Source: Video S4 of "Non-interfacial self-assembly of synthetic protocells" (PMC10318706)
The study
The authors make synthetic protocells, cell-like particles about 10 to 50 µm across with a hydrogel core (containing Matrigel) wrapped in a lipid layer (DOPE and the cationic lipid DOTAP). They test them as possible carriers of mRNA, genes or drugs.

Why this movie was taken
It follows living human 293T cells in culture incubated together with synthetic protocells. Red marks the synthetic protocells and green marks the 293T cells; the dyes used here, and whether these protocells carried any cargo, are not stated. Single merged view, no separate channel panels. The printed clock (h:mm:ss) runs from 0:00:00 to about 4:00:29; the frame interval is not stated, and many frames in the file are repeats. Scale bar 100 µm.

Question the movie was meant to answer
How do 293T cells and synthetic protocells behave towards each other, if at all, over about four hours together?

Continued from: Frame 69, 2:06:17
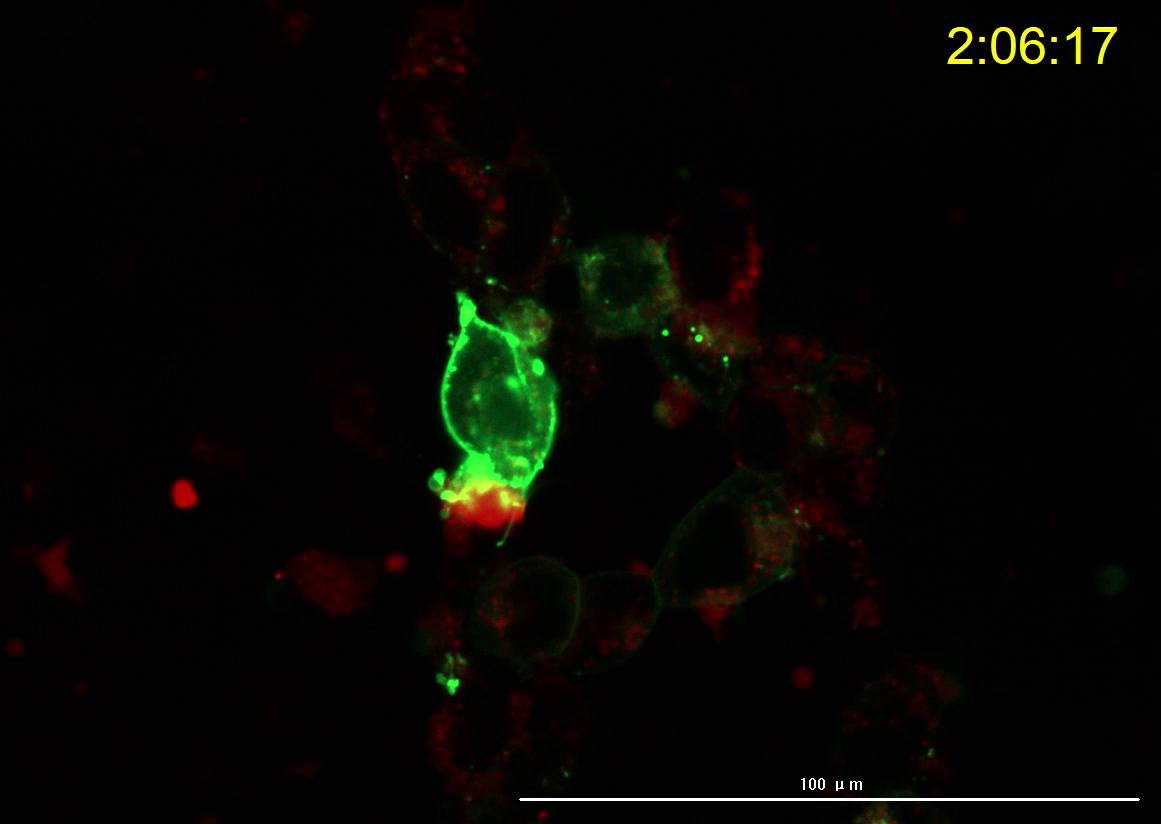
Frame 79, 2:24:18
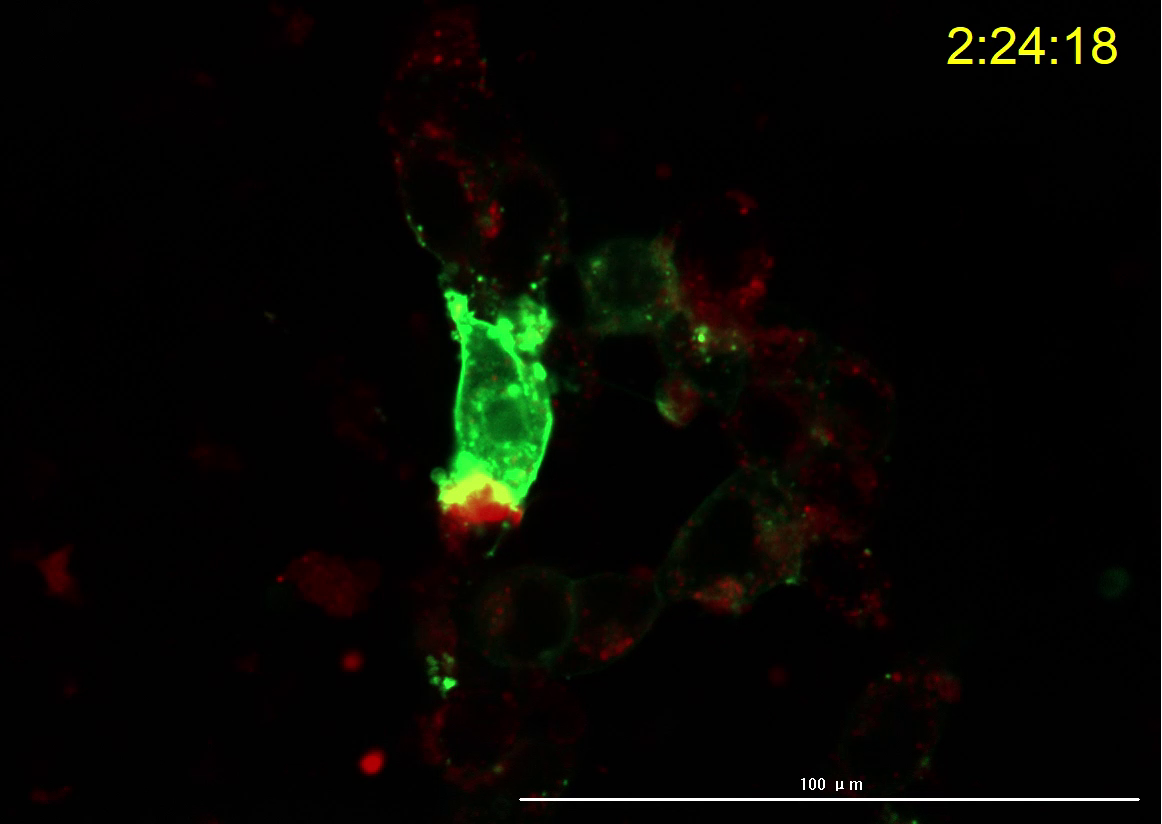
The protocell-bearing 293T cell is being drawn into a narrow column between the protocell and its upper neighbours. Its sides straighten and it narrows steadily from about 18-19 to 16 µm at similar length, which fits continued actomyosin tension between two anchored ends; fluid loss could also contribute. Marker brightens inside, around a darker disc about 8 µm wide, perhaps the nucleus. Membrane uptake or a leaky, injured surface could explain this, while neighbours do not brighten similarly.

Protocell debris near this cell is now gaining cell marker. The shoulder clump fills progressively, and a separate clump about 7 µm wide, held on a neighbour's edge across the gap, acquires marker first on the face toward the bright cell, about threefold more since 2:00 at nearly constant protocell label. A thin thread newly spans the gap to that clump. Dye passing into protocell lipid, captured cell vesicles or membrane drawn over the debris would fit; a large clump farther off stays free of cell marker.

At the attached protocell, the overlap of the two markers broadens into a cap, leaving a thinner uncovered rim. Cell membrane may be spreading over the particle or mixing with its lipid, though part of the broadening may be glare from the brightening label. The basal thread persists. Free particles drift past without sticking, so capture seems to require direct contact.

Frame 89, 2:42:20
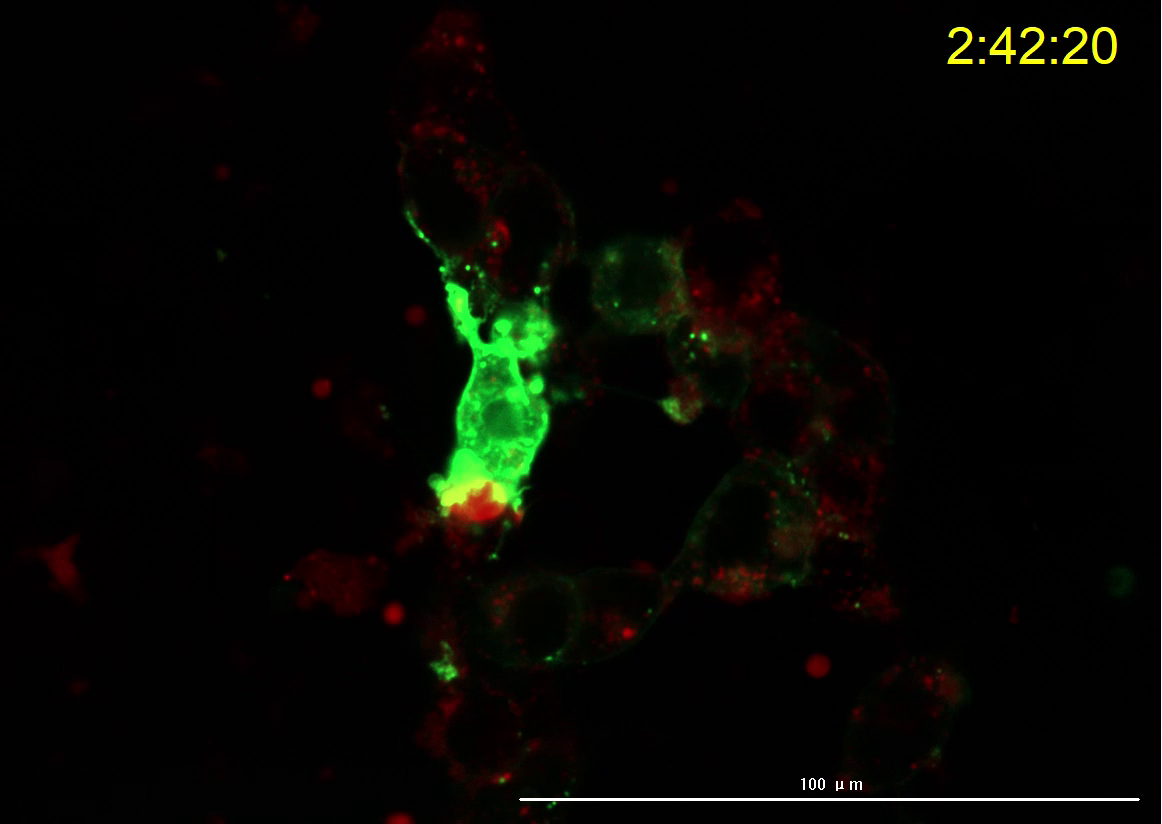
The protocell-bearing 293T cell is retracting its upper end while staying attached to its neighbours. The sides curve inward by 2:30 and a waist forms by 2:36. By 2:42 the end is about a quarter to a third narrower, and its margin has withdrawn about 3 µm between two remaining arms, a thick strand toward an upper neighbour and the marker-coated shoulder clump. Width near the presumed nucleus barely changes, so constriction is local rather than the whole-cell narrowing I described. Probably actomyosin pulls cytoplasm back while adhesions hold the arms; membrane collapse in an injured cell could look similar. Cell marker now forms a more continuous line along that neighbour's edge beyond the strand, perhaps a drawn-out tether or transferred membrane.

A ragged fragment of protocell label appears a few micrometres outside the contact at 2:30 and touches the cell's lower corner by 2:42. It may have been shed by the protocell, drifted from debris nearby or come into focus. The debris clump across the gap keeps gaining cell marker, consistent with continuing dye or membrane transfer.

At the protocell, the overlap cap shrinks back slightly after 2:24, weakening progressive wrapping, while small projections roughen the opposite corner of the cell base. The basal thread stays attached, and neighbouring cells change little.

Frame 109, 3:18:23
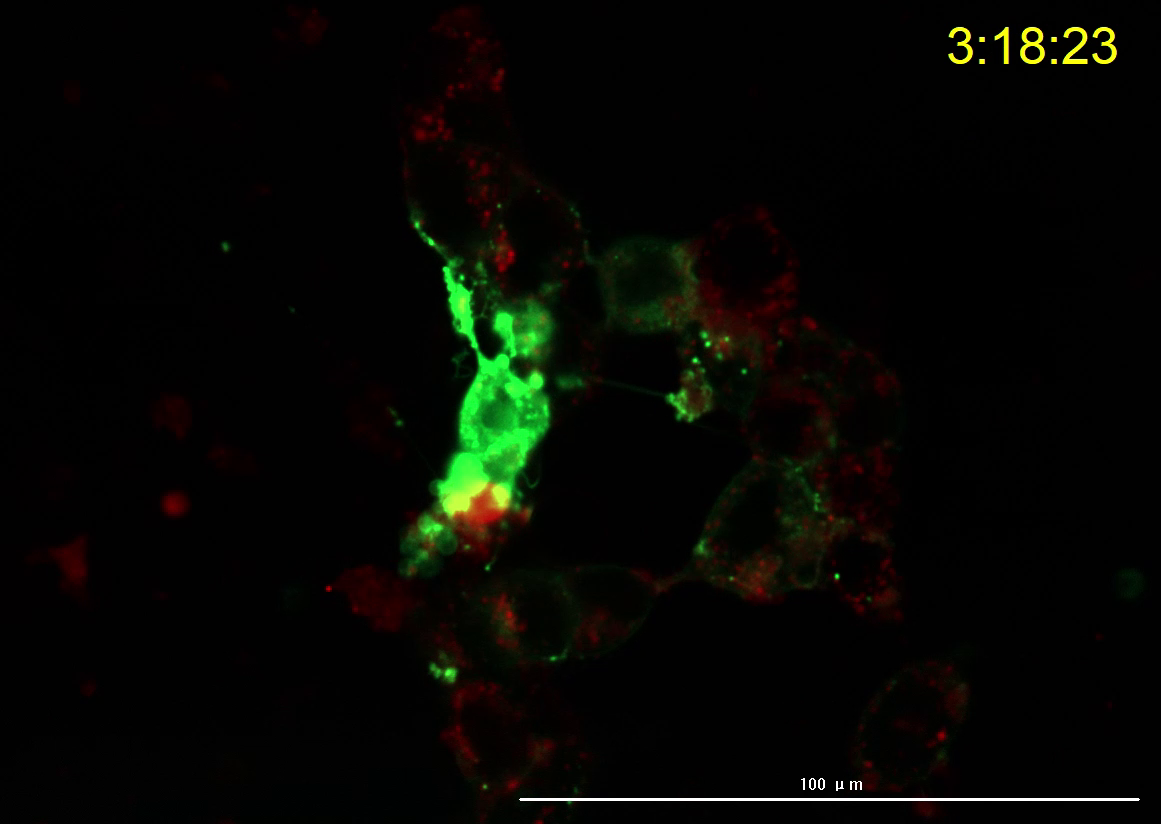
Vesicles carrying cell marker build up on the protocell fragment that reached the contact. The fragment lay against the cell corner by 2:42; streaks of cell marker appeared on it by 2:48, and by 2:54 it bore a granular tuft with pale round vesicles. By 3:18 these form a cluster roughly 10 µm long, reaching past the protocell and still enclosing protocell label. The cell may be blebbing or shedding membrane onto sticky cationic debris, or protocell lipid may be swelling into vesicles that take up cell dye; vesiculation in a dying cell is also possible. The clump across the gap and the shoulder clump carry both markers too, so proximity to this cell, rather than the attached protocell alone, seems to matter. A dim granular patch of protocell label also lies beneath the attached protocell's core from about 2:54.

At the opposite end, retraction continues slowly: the gap between the arms deepens, the strand thins to a narrow neck, and the shoulder clump dims. A fine curved filament about 5 µm long now projects from the cell's flank. The presumed nucleus and cell outline persist, so lysis is not evident.

The overlap cap still leaves part of the protocell uncovered, again without clear engulfment. In a lower neighbour, protocell label gathers into a patch beside the dark, presumably nuclear area, consistent with endosomes delivering shed material inward.

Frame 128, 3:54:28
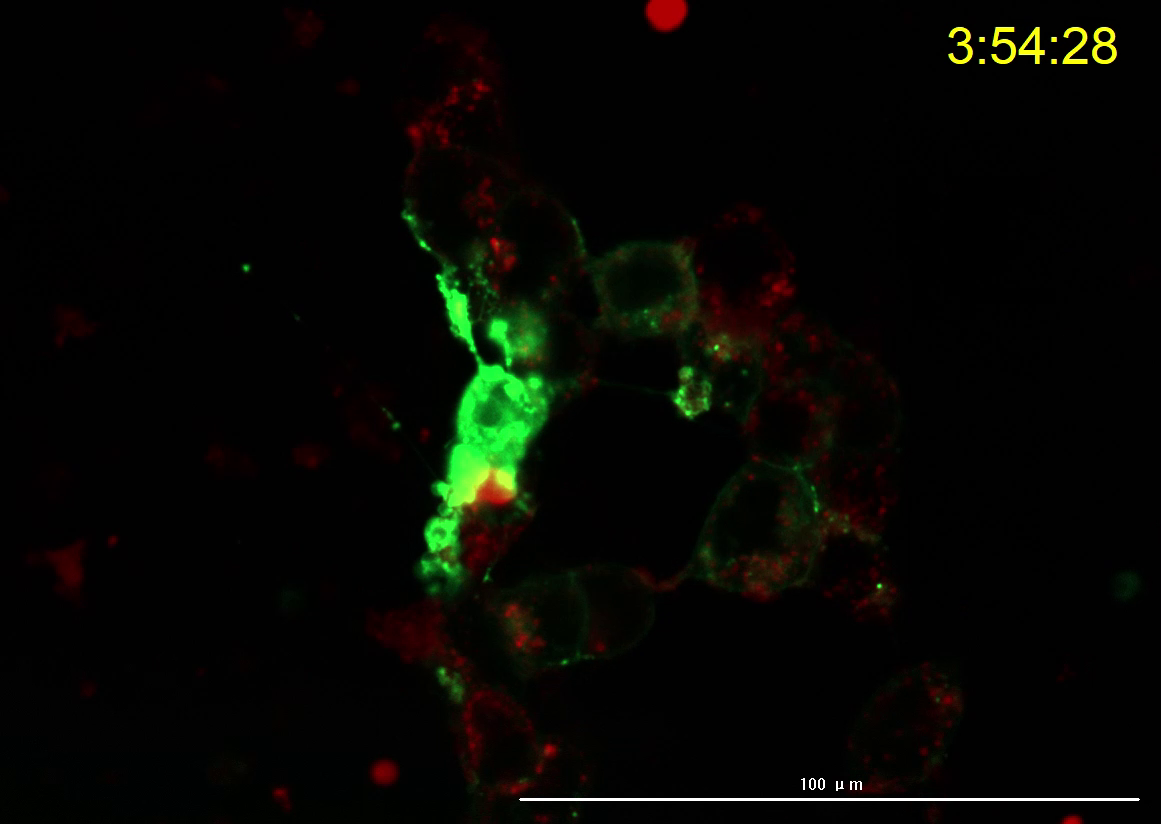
The attached protocell's bright core shrinks toward the 293T cell, leaving loose material outside it. The core's section falls by about a quarter, from roughly 57 to 43 µm², and becomes a wedge with cell marker on both flanks, its outer edge receding about 3 µm. The granular patch of protocell label seen earlier now forms a dim skirt beneath it. The skirt's far edge hardly moves after about 3:24, so the skirt reaches roughly 10 µm beyond the core mainly because the core has receded. Loosening or slow shedding of lipid or gel would fit, with membrane mixing or creeping in at the edges; a tilt or focus shift could look similar, and engulfment remains unproven.

The vesicle cluster brightens and packs into a chain beside this skirt but barely lengthens, suggesting that vesiculation has slowed and the vesicles are settling together. Cell marker on the debris clump across the gap also levels off. The cell outline and presumed nucleus persist and retraction has nearly stalled, so lysis is still not evident, though injury remains possible.

A free protocell, if tracked correctly, drifts toward a lower neighbour, stalls beside the protocell debris around 3:30–3:42, then moves away. Brief proximity is therefore not enough for capture. Neighbouring cells retain their perinuclear protocell label.

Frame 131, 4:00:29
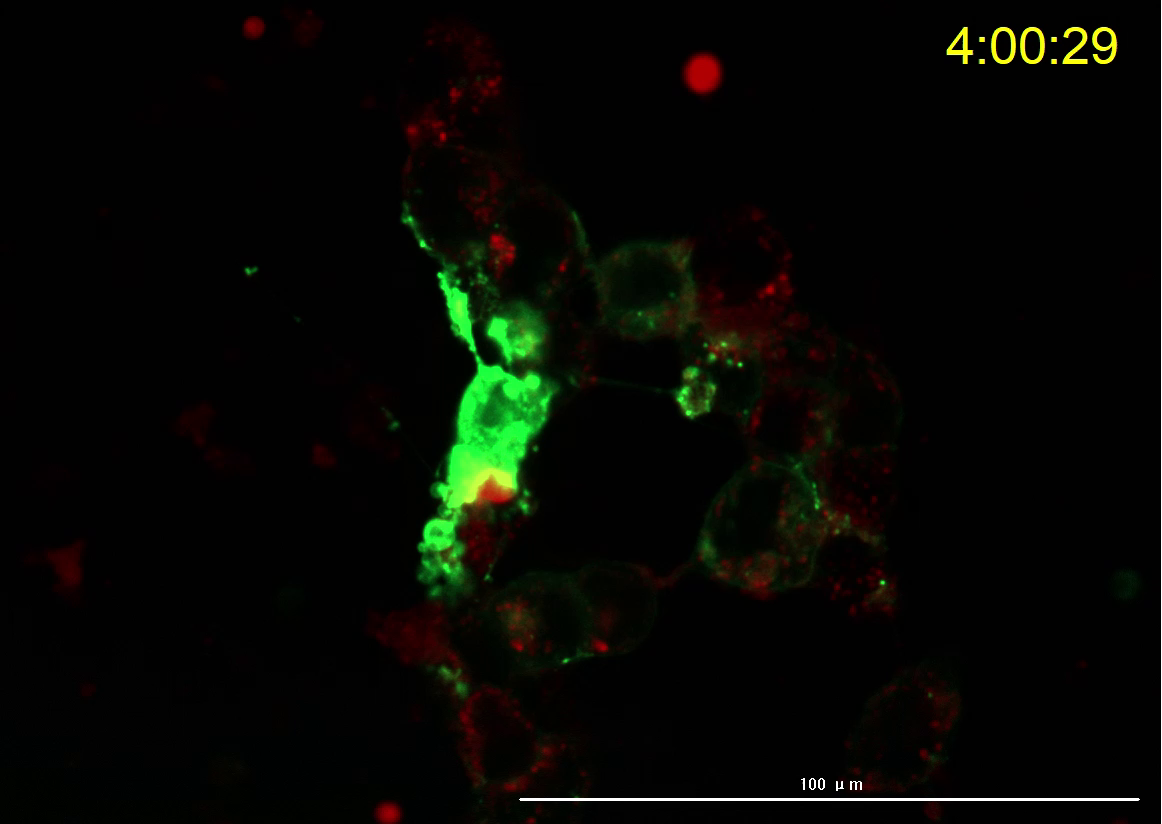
The 293T cell and its protocell end the movie still joined, with little movement of the cell itself. The cell keeps its outline, its arms to the upper neighbours and a dim, presumably nuclear region, so a failing cell has not visibly lysed, though injury remains possible. At the contact, the overlap of the two markers now closes over the top of the protocell wedge. The gap there had already nearly closed at 3:48 and reopened at 3:54, so tilt or focus may account for this step; membrane creeping over the particle or lipid mixing remains possible. The outer face is still uncovered, so neither engulfment nor fusion is shown.

The protocell-label skirt dims slightly rather than spreading further, giving no support for fast shedding. The vesicle cluster persists as distinct rings without lengthening, and nearby debris keeps its coat of cell marker.

A free protocell drifts about 10 µm and stays round. Over four hours, then, the movie supports lasting adhesion, membrane remodelling, coating of nearby protocell debris with cell marker and probable uptake of small fragments by neighbours, but not whole-particle internalisation or cargo delivery.

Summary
Human 293T cells are adherent and can remodel actin and membrane, whereas the protocell is a passive gel whose cationic lipid probably binds their negatively charged surface. At 0:00 one cell already holds an 11 µm protocell at one end. Its outline advances around the particle by 0:36, leaving about a tenth projecting, and the protocell deforms by 1:12. By 1:30 the cell has rounded to about 21 µm, probably through a large bleb, but the protocell still projects beyond it. Marker-rich vesicles appear at the contact by 1:36; the visible cell shrinks by 1:42, re-expands by 1:54, then becomes beaded by 2:00. From 2:06 to 2:42 it is drawn into a column between the protocell and its neighbours, then narrows at its upper end, probably under actomyosin tension. Nearby clumps of protocell debris meanwhile gain cell marker, and one that reaches the contact by 2:42 becomes a vesicle cluster by 3:18. The visible protocell shrinks to a wedge by 4:00. Neighbouring cells gain protocell-label puncta but mostly keep their form.

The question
The movie answers partly. One 293T cell keeps hold of a protocell for four hours and changes dramatically while attached (0:00, 1:30, 2:42, 4:00), whereas free protocells drift past without being captured. Early wrapping looked like engulfment, but the particle projects beyond the cell at 1:30 and is still partly uncovered at 4:00, so whole-particle internalisation is not shown. Overlap of the markers at 2:00–4:00 fits membrane covering or lipid mixing; it does not prove fusion, and the cell marker is saturated there. Puncta in neighbours (0:36 onward) suggest uptake of shed material. With one attached pair, a single optical view and no protocell-free control, neither typical behaviour nor causation can be established.

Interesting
First, the attached cell's marker brightens strongly, including inside, mainly between 1:54 and 2:42, while neighbours stay dim. Membrane uptake or dye entering an injured cell could explain this; the brightening is clear, its cause uncertain. A viability dye, calcium reporter and neutral-lipid protocells would test injury and the role of charge.

Second, three pieces of protocell debris near this cell gain cell marker: one at its shoulder (from about 2:00), one on a neighbour's edge across the gap (2:12 to 3:42, about tenfold at steady protocell label) and one at the contact (from 2:48). A larger clump farther away never does. Cell dye or membrane therefore probably passes onto sticky cationic lipid, by vesicle capture, membrane spreading or dye exchange. Two differently anchored membrane markers would separate these. A thin thread about 17 µm long, visible from 2:24, runs from the bright cell's side to the clump across the gap, though its near end is lost among puncta; it could be a retraction fibre or membrane tether, and whether it carries material is unknown.

Third, neighbours without a visible attached protocell acquire puncta around dark, presumably nuclear areas. Their number roughly doubles from 0:36 to 2:54 and then levels off, while the haze of label in the medium has faded by about 1:12. Shed lipid may therefore reach cells more readily than whole particles. Plain DOTAP/DOPE liposomes enter cells mainly by endocytosis [PMC5855568], but I am surer of the accumulation than of the route; focus and lipid-dye transfer could contribute. Endosome markers, dynamin inhibition and separate gel and lipid labels would test it.

